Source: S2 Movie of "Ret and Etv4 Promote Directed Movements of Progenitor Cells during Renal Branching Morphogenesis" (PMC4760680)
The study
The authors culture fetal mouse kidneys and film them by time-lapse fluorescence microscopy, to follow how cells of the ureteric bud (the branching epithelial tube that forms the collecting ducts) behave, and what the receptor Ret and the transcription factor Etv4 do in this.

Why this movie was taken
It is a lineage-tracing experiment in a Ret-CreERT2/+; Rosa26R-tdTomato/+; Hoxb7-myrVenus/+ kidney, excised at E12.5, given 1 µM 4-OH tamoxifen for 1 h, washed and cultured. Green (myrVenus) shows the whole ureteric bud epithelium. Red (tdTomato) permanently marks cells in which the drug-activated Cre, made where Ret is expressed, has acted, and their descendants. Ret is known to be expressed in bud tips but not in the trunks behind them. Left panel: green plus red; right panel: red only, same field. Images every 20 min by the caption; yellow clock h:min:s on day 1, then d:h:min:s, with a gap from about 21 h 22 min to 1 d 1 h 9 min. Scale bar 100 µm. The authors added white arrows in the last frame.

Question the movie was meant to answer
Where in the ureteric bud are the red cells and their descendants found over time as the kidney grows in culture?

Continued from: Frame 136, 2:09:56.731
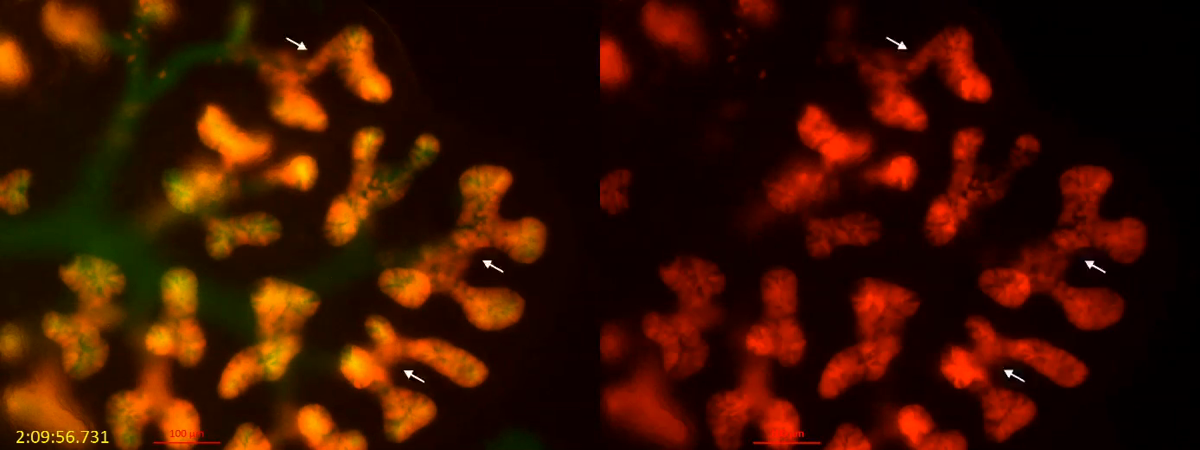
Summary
The ureteric bud grows by repeatedly splitting its tips and leaving trunk behind them. From other work, mesenchymal GDNF sustains this through Ret on tip cells, and tip progenitors either self-renew or are left behind as trunk (PMC4974664). Here a tamoxifen pulse permanently marked a subset of Ret-expressing cells in a bud already branching at time 0.

tdTomato became detectable at about 8–10 h, in tips but not trunks; the delay probably reflects recombination and reporter maturation. By 17–21 h, the lowest tip and the lower outer side tip were splitting, with marked cells in every lobe and at the forming cleft. After the recording gap, from about 25 h, both outer side tips had split, and their daughters and the epithelium joining them carried label. From 31 to about 41 h each outer side tip split again into four ends. To 48 h, ampullae advanced and the segments between them narrowed into short stalks that kept marked cells, with unmarked cells among them. The whole tree drifted meanwhile, but the tips also moved away from their parent branch points, at roughly 3–4 µm per hour for most of this time. Older trunks stayed mostly dark. Rising tdTomato probably reflects protein accumulation, so it does not measure proliferation.

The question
Descendants of Ret-expressing cells are found in the tips throughout, in both daughters of each clearly resolved split, and later in the new segments behind and between them. They do not visibly spread far into most trunk that existed before labelling. The movie answers this clearly at the population level: 17:01 shows tip label with dark trunks, 1:07:09 and 1:21:49 show marked connecting segments, and the arrows at 2:09:56 point to such segments. It answers only partly at the cell level. Individual cells were not followed here, so whether one progenitor produces both tip and trunk cells, and whether every segment matures into trunk, remain open in this movie. Another movie of the same study follows the descendants of a marked tip cell, and there some end in the tip and others in the stalk behind it. Specks on the upper trunk and a diffuse labelled tail in the stalk behind one inner bud could be marked cells in older trunk, autofluorescence or blurred light; faint trunk label could also be missed.

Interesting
The border between marked distal epithelium and dark older trunk largely persists to 48 h. New trunk may be added mainly behind tips, with little backward mixing. I am moderately confident in the pattern, less in the mechanism. Photoconverting small patches of tip or trunk and tracking them would test it, and would settle whether the tail behind the inner bud is an exception.

The inner bud's slender side arm carries sparse, interspersed marked patches, although its end is marked. Few labelled founders may have entered it by chance, or marked and unmarked cells may differ in their tendency to remain in tips. Confidence is low; sparse multicolour labelling with single-cell tracking, including a Ret-independent Cre, would distinguish these.

The outer side tips and the lowest tip showed label first, and inner tips looked dimmer at 17 h. Cre, and perhaps Ret, may be higher in peripheral tips, but depth, focus or drug access could explain this. Confidence is low; measuring Ret transcripts and the recombined fraction per tip in confocal stacks would help.

